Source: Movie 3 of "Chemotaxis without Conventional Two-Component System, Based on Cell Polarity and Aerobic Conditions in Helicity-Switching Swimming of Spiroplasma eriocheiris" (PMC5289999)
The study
The authors study swimming and chemotaxis in Spiroplasma eriocheiris, a wall-less helical bacterium that infects the Chinese mitten crab. It has no flagella, and cells are 2 to 10 µm long. They combine genome sequencing, chemotaxis assays, light microscopy of swimming cells, electron microscopy and protein identification.

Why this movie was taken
It is part of the basic description of how individual cells swim. Cells of the type strain, cultured in aerobic conditions, were suspended in PSF buffer (phosphate, sorbitol, fructose) with 0.6% methylcellulose, which makes it viscous. No added attractant is mentioned. There is no fluorescent marker; cells appear bright on a dark background, which looks like dark-field, but the caption does not name the optics. Single panel, image width 9 µm, played in real time. No clock or scale bar is seen in the two frames supplied, and the frame rate is not stated; about half of the 719 frames are duplicates. A dark vertical bar at the same place in both frames is not explained.

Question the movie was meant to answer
How do the position, direction of travel and body shape of a swimming cell behave over time?

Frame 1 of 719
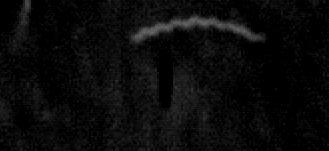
Spiroplasma eriocheiris swims without flagella or a cell wall, by changing the shape of its own helical body. Beneath its single membrane lies an internal ribbon, which in spiroplasmas contains fibril protein and several MreB relatives, bacterial actin homologues. In other work, a segment of the helix switches handedness, and the boundary between left- and right-handed stretches travels along the cell as a kink. The helix turns as the kink passes, pushing on the fluid. Inertia is negligible at this size, so thrust depends on drag, and methylcellulose gives the helix a more resistant medium. With no added attractant mentioned, the movie tests how bending and helix switching relate to position and heading during basic swimming.

Here one cell spans about 3.7 µm end to end, within the species' normal range. Its long axis bows into a smooth arc, showing how flexible a wall-less body is, and faint scalloping along it probably marks the helical turns, though they are barely resolved. No sharp kink is evident, so it may be between kinks, or a small one may be hidden. One end looks thinner, possibly the tapered pole, but a single frame cannot establish polarity or swimming direction. A fainter filament at the field's edge is probably a second cell, partly out of focus.

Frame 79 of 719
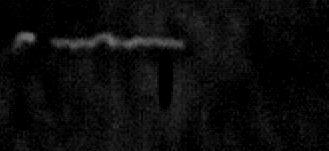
The cell swims by repeatedly bending and realigning its body, advancing about 2.2 µm toward its neighbour, with one end consistently leading. Progress is uneven: an angular bend first forms near the trailing end while the leading end barely moves. Both ends then advance together, until a sharp kink forms about 1.2 µm behind the leading end. The front swings steeply aside and blurs, probably tilting out of focus, so the visible span shortens briefly to about 2.7 µm. The cell then holds an arc and nearly stops before it realigns: the front extends slightly, the rear backs out about 0.5 µm, and the original span returns. Bending explains the shortening, and the turn does not last.

These kinks probably reflect the internal ribbon switching helix handedness, rotating the segments and generating thrust against the viscous medium. Handedness is unresolved, however, and no single kink can be followed far along the body.

The earlier thin end now trails without staying distinctly thinner, so it is poor evidence for the tapered pole. The neighbour also curls into a hook, then mostly fades, probably by tilting out of focus.

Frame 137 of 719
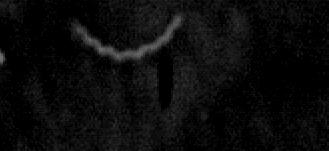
The cell keeps creeping toward its neighbour, then bends into a deep arc and moves back. Its leading end first advances about 0.9 µm, with short retreats, until it overlaps the neighbour's hooked end. It then withdraws about 1.5 µm while the old trailing end shifts about 0.9 µm the same way, so the whole body has been displaced. The span falls to about 2.9 µm, but length along the arc stays near 3.7 µm: the cell bends without contracting. The neighbour moves the opposite way, arguing against uniform drift.

As the withdrawal begins, a bend near the old trailing end stays almost fixed in space while the body slides through it, so along the body it moves toward the old leading end, opposite to the direction of travel. That is how a kink driving the retreat should look.

Scalloping of the leading half, repeating every 0.4–0.5 µm, probably shows helical turns, while the rear looks smoother. The ribbon may hold the two segments in different helical states. Contact might have triggered the retreat, but overlap in projection does not prove touching. The earlier consistent lead by one end was temporary.

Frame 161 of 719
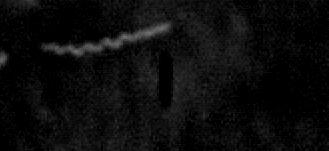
The cell opens its arc and swims forward again as a bend runs from the leading to the trailing part of the body. The arc first sharpens into a kink about 1.7 µm from the trailing end, with a weaker opposite bend behind it, while the ends make little headway. The main bend then appears about 1.3 µm and next 0.7 µm from that end, before it flattens away. As it leaves, the former leading end extends quickly by about 0.4 µm. Overall that end advances about 0.9 µm toward the probable neighbour and the rear follows by about 0.3 µm, so this is net movement as well as straightening.

The bend keeps the same sense as it shifts, which favours one kink running rearward over two separate bends, though its last step is large. In other spiroplasmas, paired kinks run rearward as the ribbon switches handedness (PMC6244147). Helical turns now show clearly along the front two-thirds, probably the segment in one helical state. The retreat was therefore brief, not a lasting reversal.

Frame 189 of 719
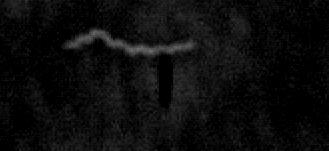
The cell reverses again, now with a bend visibly travelling along its body opposite to its direction of travel. It first creeps forward about 0.2 µm and pauses. A bend then appears about 1.1 µm from the former trailing end and is next seen 1.8 µm and then 2.7 µm from it. Meanwhile both ends shift about 0.8 µm backward, almost all in the last two steps. The span stays near 3.5 µm, so the whole cell moves rather than merely bending.

This is the clearest sign so far of a propagating kink: it runs from the new front to the new rear, as expected if it drives the fluid backward. An opposite bend follows it, and the smoother segment behind lengthens as the scalloped one shortens, probably because the ribbon is switching helix handedness. Handedness itself remains unresolved.

Just before the reversal the probable neighbour was a tip at the field's edge, about 1 µm away, and it slipped out as the reversal began, weakening contact as a necessary trigger. Either end can evidently initiate a kink and lead.

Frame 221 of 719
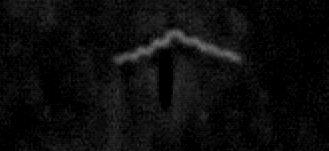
The cell keeps swimming in its newly reversed direction, driven by successive kinks that travel rearward from the same leading end. It first stalls: a bend opposite to the last kink holds about 1.1 µm behind the front while both ends stay nearly still. That bend then runs rearward to about 1.7, 2.3 and 2.8 µm, and the cell moves with it. Next, an oppositely directed bend is seen near 1 µm, pauses there, and then moves to 1.3 and 1.9 µm. The front gains about 1.3 µm and the rear about 1.4 µm overall, fastest as the body swings from one bend to the other.

Kink travel and swimming largely stop and start together, which supports kinks as the source of thrust. The bends travel in bursts separated by pauses, so the ribbon's switch does not spread at one steady rate. The alternating bends fit a pair of kinks that changes handedness and then restores it, although body rotation could also contribute to the swing. Unlike the earlier brief retreat, this reversal lasts through several kinks.

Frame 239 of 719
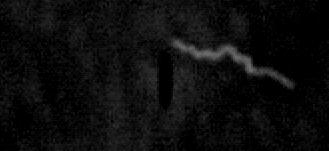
The cell keeps swimming with the same end leading, as one kink runs off the rear and another follows. The kink passes from 1.9 to about 2.4 and 2.8 µm behind the front, then disappears at the rear, and the trailing arm falls into line with the leading one. A new bend, first seen about 0.7 µm behind the front, moves to 1.2 and then 1.8 µm. Both ends gain about 1.6 µm, nearly all before the last two steps.

The kinks advance unevenly: the first pauses before running out, and the second starts fast, then slows. The second almost stops near 2 µm while an opposite bend sharpens about 1 µm behind the front. The front stalls as the rear draws in slightly, again linking kink travel to thrust. The short zigzag between these bends is probably a segment of opposite handedness, though enlarged helical turns could look similar. Why propagation pauses is unclear.

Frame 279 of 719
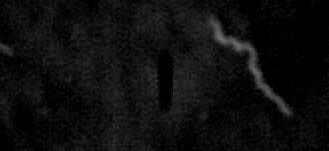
The cell interrupts its forward swimming with a brief retreat, then launches a kink off its rear and sets off on a heading turned by about 30°. Both ends first gain about 0.6–0.7 µm as the zigzag opens and the front briefly curls, leaving one main bend about 2.2 µm behind the front. The body then backs up by about 0.8–0.9 µm as that bend softens into a broad arc, and pauses. Next the bend sharpens about 1.9 µm behind the front, runs to about 2.6 µm and off the rear, which swings about 1 µm sideways while the front advances. Two opposite bends follow, about 2.2 and 3 µm behind the front, with further advance.

No sharp kink travels during the retreat, yet it is not drift. The helical turns stay almost fixed in space while the body slides back through them, as in a screw: both ends move about 0.5 µm, the turns only about 0.15 µm. Slow rotation of helical segments is therefore the likeliest cause, and recoil of a fixed shape is less likely. The later kink realigns the arms and so reorients the cell.

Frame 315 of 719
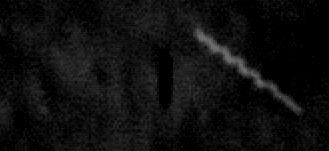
The cell completes another brief stroke, then relaxes into an almost straight helix and slides back, ending close to where it began with its axis turned by about 15°. A kink appears about 1.2 µm behind the front and is next seen at 1.7 µm, then as a broader curve near 2.4 µm. The front and rear each gain about 0.6 µm, again linking rearward kink travel to thrust. The rear then whips back about 0.6 µm while the front stays put, as the curve flattens into a weaker, opposite zigzag.

Both ends retreat a further 0.3–0.4 µm with no clear travelling kink. Slow helix rotation could cause this, or elastic recoil; drift is possible, since the neighbour's tip withdraws the same way.

Helical turns persist along the rear 60% or so, beside a smoother front. The ribbon could hold the two stretches in different states. However, this end of the cell also looked smoother earlier, when it was trailing, so smoothness may belong to that end rather than mark a switched segment. Bending therefore need not yield net progress.

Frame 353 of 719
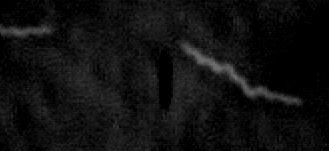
The cell now turns more than it travels: it holds its nearly straight helix, then bends, and ends with its axis rotated by about 12°. The helical turns along the rear stay clear at first, so the ribbon probably holds its state. A bend then appears about 1.7 µm behind the front, next at 1.1 and then 1.4 µm. Its two arms swing in opposite senses, as expected for a free swimmer with no net torque, before the rear realigns about 0.5 µm sideways and backward. The front gains only about 0.2 µm, then loses it.

Without steady rearward travel, the bend yields little thrust. It may have been replaced by a new one, or body rotation may have changed its apparent place. The final zigzag, with an opposite bend at about 2.2 µm, probably encloses a segment of switched handedness, though that is unresolved.

The probable neighbour re-enters and finally advances as this cell slips back, so uniform drift cannot explain that last step.

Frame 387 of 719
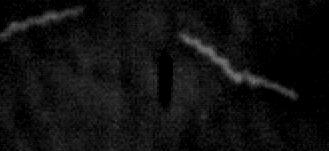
The cell makes another back-and-forth excursion, ending within about 0.3 µm of its starting point and on nearly the same axis. Both ends first slip back about 0.4–0.6 µm as the zigzag opens into a nearly straight helix and a shallow arc forms, and the cell pauses. It then returns about 0.5 µm, first by a slow creep and then in one quick step, while the main bend shifts from about 1.6 to 1.9 µm behind the front. That fits a short rearward kink giving thrust, but the bend then stalls and the cell slips back slightly.

In the slow parts the helical turns stay nearly fixed in space while the body slides through them, backward and then forward. The cell therefore seems to screw itself through the viscous medium by slow helix rotation, probably without a sharp kink. Turns stay clear along roughly the rear two-thirds and the front is smoother, as this end has often been, so smoothness alone need not mark a second helical state.

The probable neighbour swings its tip sideways and advances about 0.9 µm, partly while this cell retreats, so uniform drift cannot explain the backward slip.

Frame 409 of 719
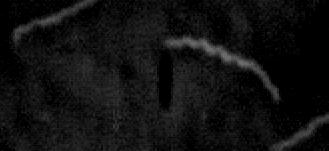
The cell holds its position while its zigzag sharpens, then retreats as that zigzag gives way to an arc bowed the opposite way. At first the front stays within about 0.2 µm and the rear drifts mainly sideways. In the last two steps the front draws back about 0.5 µm and the rear about 0.3 µm, so this is backing up as well as bending.

A new bend appears about 0.9 µm behind the front, then at 1.2 µm, while another forms nearer the rear. Because the cell backs up even as the front bend shifts rearward, that bend's motion alone does not predict thrust. Two bends acting together, body rotation or elastic relaxation could be responsible.

The zigzag's peaks lie about 0.6 µm apart, close to the helical repeat, and it merges into the scalloped rear two-thirds. Enlarged turns now look as likely as a switched segment. The neighbour hooks its rear and swings away while a third cell passes in front, so drift cannot be uniform; whether they influence this cell is unknown.

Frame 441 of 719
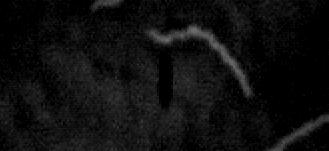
The cell backs up about 1 µm, straightening into an almost straight helix, then reverses into a forward stroke driven by two bends travelling rearward. Early in the retreat the front bend moves about 0.4 µm closer to the front and flattens. Meanwhile the helical turns, repeating every 0.4–0.5 µm along the rear two-thirds, are not carried back with the body. The body therefore slides through its own shape, as expected for slow rotation of helical segments. Recoil or drift of a fixed shape would carry the turns along, and the neighbour's tip moves the opposite way. A bend moving toward the front while the cell backs up also fits kink thrust run in reverse.

The front then swings sideways as a sharp bend forms about 1.5 µm behind it, with an opposite bend near 2.3 µm, while the rear barely moves. Next, both bends appear about 0.7 µm farther back, and the front gains about 0.4 µm and the rear 0.5 µm. The smooth front arm lengthens at the expense of the scalloped rear, probably as the ribbon's switch spreads. This again links rearward bend travel to thrust, although the cell still ends about 0.6–0.7 µm behind its start.

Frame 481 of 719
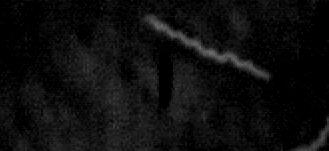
The cell backs up, then swims forward again, and its main bend travels in opposite directions during the two strokes. Both ends first retreat about 1.2 µm while the bend shifts from about 2.4 to 1.9 and 1.3 µm behind the front, then broadens at roughly 0.6–1.1 µm. The bend stays almost fixed in space as the body slides back through it, so passive drift of a fixed shape cannot explain this retreat. The helical rear lengthens and the smooth front shortens, probably as the ribbon's boundary moves toward the front and undoes the earlier switch.

The stroke then reverses: a bend is seen at about 1.8 and 2.9 µm, then vanishes as the rear swings into line, and both ends advance about 1.3 µm. Kinks travelling either way thus seem able to drive swimming, perhaps explaining some earlier retreats. The cell ends nearly straight at 3.7 µm, with helical turns along most of its body, so the ribbon has probably returned to a largely uniform state. The front gains little net ground.

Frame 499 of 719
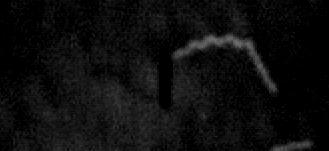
The cell launches two opposite bends that run rearward together, but the second stops midway, so the stroke yields more bending than progress. The first appears about 1.9 µm behind the front, is next seen at 2.3 and 2.9 µm, then vanishes at the rear. The second follows from about 1.0 to 1.4 and then 2.0 µm. Meanwhile the rear draws in about 1.4 µm, while the front mainly swings aside about 0.6 µm, cutting the span from 3.7 to about 2.8 µm.

Behind the front, the smooth arm doubles in length as the scalloped stretch shortens, probably because the ribbon's helix switch spreads rearward. With the pair reduced to one bend, the two arms stay sharply angled; in other spiroplasmas, a second kink normally follows the first out and restores alignment.

The bend then slips forward to about 1.5 µm, helical turns reclaim part of the smooth arm and the rear backs out about 0.3 µm. The switch has probably partly reverted, though elastic relaxation or body rotation could contribute.

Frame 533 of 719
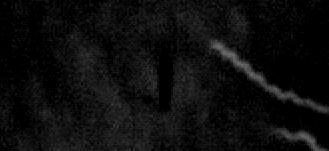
The cell recovers from the stalled stroke: after a pause, the main bend runs off the rear and the cell swims clearly forward. At first the bend only softens into an arc, about 1.6–1.9 µm behind the front, and both ends stay nearly still. It then re-sharpens near 2 µm, with an opposite bend about 1 µm behind the front, runs quickly through about 2.5 and 3.1 µm, and disappears as the rear falls into line. A new bend holds about 0.4 µm from the front, then appears near 1.4 µm. The front gains at least 1.5 µm, reaching the field's edge, and the rear about 1.2 µm. The probable third cell, re-entering, moves the opposite way, against uniform drift.

This supports rearward kinks as thrust: propagation and swimming stall and resume together. Helical turns now reach to within about 1 µm of the front, including part of the formerly smooth arm, while the last stretch stays smoother. The opposite bend may have restored the ribbon's state, but its passage is not seen, so smoothness remains an insecure sign of a switched helix; tilt or rotation could also hide turns.

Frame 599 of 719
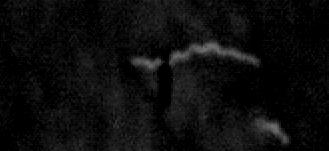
The cell reverses and swims strongly with its former rear end leading, the largest such run since the early switch of direction. It first completes a short forward step: an angular bend forms about 1.8 µm from the rear, which swings roughly 1 µm, mainly sideways, while the front passes out of view. The bend softens into a broad arc and the cell pauses. It then starts back slowly, by about 0.6 µm, with no sharp kink in view. Helical turns along its visible length stay nearly fixed in space as the body slides through them, as in a turning screw.

It then accelerates, both ends gaining about 1 µm in one step as an opposite kink gives way to a new bend. That bend is first seen about 1 µm behind the new front, then at 1.8 and 2.3 µm, staying almost fixed in space while the body slides through it; another, oppositely directed, follows near 0.5 µm. This supports kinks, probably helix switches in the internal ribbon, providing thrust in either direction.

The probable third cell shifts the same way, so drift may contribute, but it moves much less and hardly at all in the last step.

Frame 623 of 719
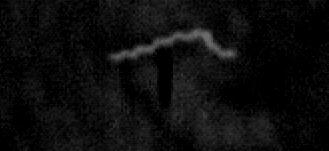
The cell pauses partway through its reversed run, then strokes again with the same end leading, so this reversal survives a stall. At first the main bend holds about 2.2 µm behind the front, the opposite one near 0.5 µm, and the body slips back only about 0.1 µm. The front bends then rearrange abruptly into a zigzag, and the cell surges: the front gains about 0.5–0.6 µm and the rear 0.3–0.4 µm, followed by about 0.2 µm each. Two opposite bends end up crowded into the rear third, about 2.7 and 3.4 µm behind the front.

Swimming thus resumes as bending shifts rearward, as expected if helix switching in the ribbon provides thrust. However, the bends change too much between views to follow individually, and body rotation could contribute. The long front arm is left fairly straight, with helical turns every 0.4–0.5 µm, so that stretch probably shares one helical state.

The probable third cell fades into a blur before the surge, probably leaving focus, so drift is harder to exclude.

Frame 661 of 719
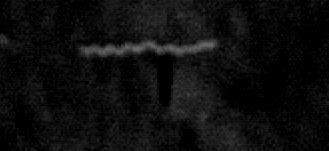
The cell keeps swimming with the same end leading, as one kink runs rearward and leaves a nearly straight helix. The two rear bends first give way to an arc peaking about 1.6 µm behind the front, with little advance by the front. This bend is then seen at about 2.3, 2.6 and 2.8 µm before flattening. The front gains about 0.8 µm and the rear 0.5 µm overall; part of that difference is straightening, since the span recovers from 3.4 to 3.7 µm.

Propagation and swimming slow together near the rear, again supporting the kink as thrust, though the slowing shows its rate is not always steady. The final quick gain comes mostly at the front as the bend opens, so release of bending probably contributes.

Helical turns extend rearward as the smooth arm shortens, consistent with the ribbon converting that stretch to the front's helical state, although tilt could also hide turns. The cell then pauses, with only a shallow zigzag.

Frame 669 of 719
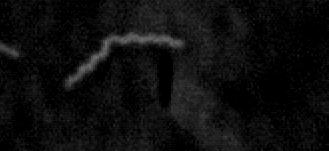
The cell swims out of its pause by starting a new kink near its leading end, and the kink runs rearward while steering the front onto a new course. The kink is first seen about 0.9 µm behind the front, then about 1.7 µm. It shifts only about 0.3–0.4 µm backward in space while the body slides through it. The rear draws forward nearly 1 µm along its own axis. The front gains about 0.4 µm but swings about 1 µm sideways, leaving its arm 45–50° off the rear's line. Length along the body stays near 3.7 µm, so this is rotation plus translation, not contraction.

The lengthening front arm is probably the part of the ribbon that has switched helix handedness. Helical turns show on both arms, so smoothness does not mark the switched state here. Handedness remains unresolved. No second kink has clearly followed to restore alignment.

The probable neighbour re-enters and advances toward this cell, against its direction of travel, so uniform drift cannot explain the stroke.

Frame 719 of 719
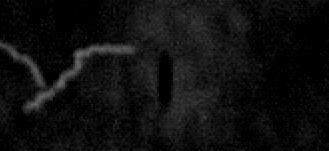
The cell turns its new heading into forward swimming, then pauses and strokes again with the same end leading. The kink continues from 1.7 to about 2.0 and 2.5 µm behind the front while both ends advance. It then weakens to a shallow bend as the rear swings toward the front arm's line. A second kink is therefore not visibly needed for partial realignment. During the pause, helical turns are clear along the front two-thirds and faint behind, perhaps because the ribbon's switch has stopped there.

A zigzag forms near the front before the cell surges. The bends rearrange too much to follow individually, but the resulting opposed pair then shifts from about 1.3 and 1.8 to 1.7 and 2.2 µm. Each end gains about 1.3 µm overall, again supporting rearward bending as thrust. With the bends only 0.4–0.5 µm apart, an enlarged helical turn remains possible.

The neighbour, hooking and straightening, advances against this cell's travel until they overlap. Contact is unproven, and the cell keeps swimming.

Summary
*Spiroplasma eriocheiris* swims by bending its own helical body. In spiroplasmas, an internal ribbon of fibril and MreB proteins probably switches helix handedness, and the boundary travels along the cell as a kink that pushes on the fluid (PMC8432965). Handedness was never resolved here.

The frame rate is unknown, so times are frame numbers. The cell swam toward a neighbour (1–79), retreated in an arc (by 137) and returned (161). It then reversed as a kink visibly travelled rearward (189), and successive kinks drove a sustained run (189–239). From about 240 to 499, strokes, stalls and backward slips alternated, giving little net progress in the later part. A kink that had stalled by 499 then ran off the rear, and the cell reached the field's edge by 533. It reversed again by 599 and swam with its other end leading to 719. Length along the body, where measurable, stayed near 3.7 µm, so the cell bent without contracting.

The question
Mostly answered for this cell. Position changes in uneven steps. When a bend could be followed as it shifted along the body, the body moved the opposite way in 56 of 63 steps, equally for bends running toward either end; while bends stalled, it moved about a third as far per step. Kinks advance in bursts and pauses, not at a steady rate. Either end can lead, in sustained runs (189–239, 599–719) and brief retreats. Heading shifts through unequal bending and realignment (279, 353, 669). The body alternates between a nearly straight helix, broad arcs, single kinks and zigzags, with span falling from 3.7 to about 2.7–2.8 µm (near 55 and 493).

Between kinks the cell also creeps slowly either way with no sharp kink (around 255, 360, 375, 560). Its helical turns then stay nearly fixed in space while the body slides through them, as in a screw, which argues against drift or recoil of a fixed shape. One cell, two-dimensional views and an unknown frame rate leave handedness, speed and turning frequency unsettled.

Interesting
1. Either end initiated kinks and led, without any mentioned attractant. In other work, spiroplasmas mainly swim toward the tapered end and sometimes reverse by reversing kink travel (PMC8432965). The tapered end could not be identified here. The reversals are secure, their cause is not. Track many cells with a labelled tapered pole.

2. A kink could turn back: around 441–481 the main bend ran toward the old front while the cell backed up, paused, then ran rearward as it swam forward. Helix switching may be reversible partway along the ribbon. Confidence is fairly good for the bend's path, moderate for the mechanism. High-speed three-dimensional imaging that reads handedness would test it, as would perturbing MreB.

3. Scalloped and smoother stretches coexisted, but the last micrometre or so of the same end was usually the smoother, whether it led or trailed. Smoothness may therefore be a property of that end, or of its tilt, rather than a switched helical state. Confidence is low to moderate. Cryo-electron tomography of cells frozen while swimming could compare the ribbon in both stretches.

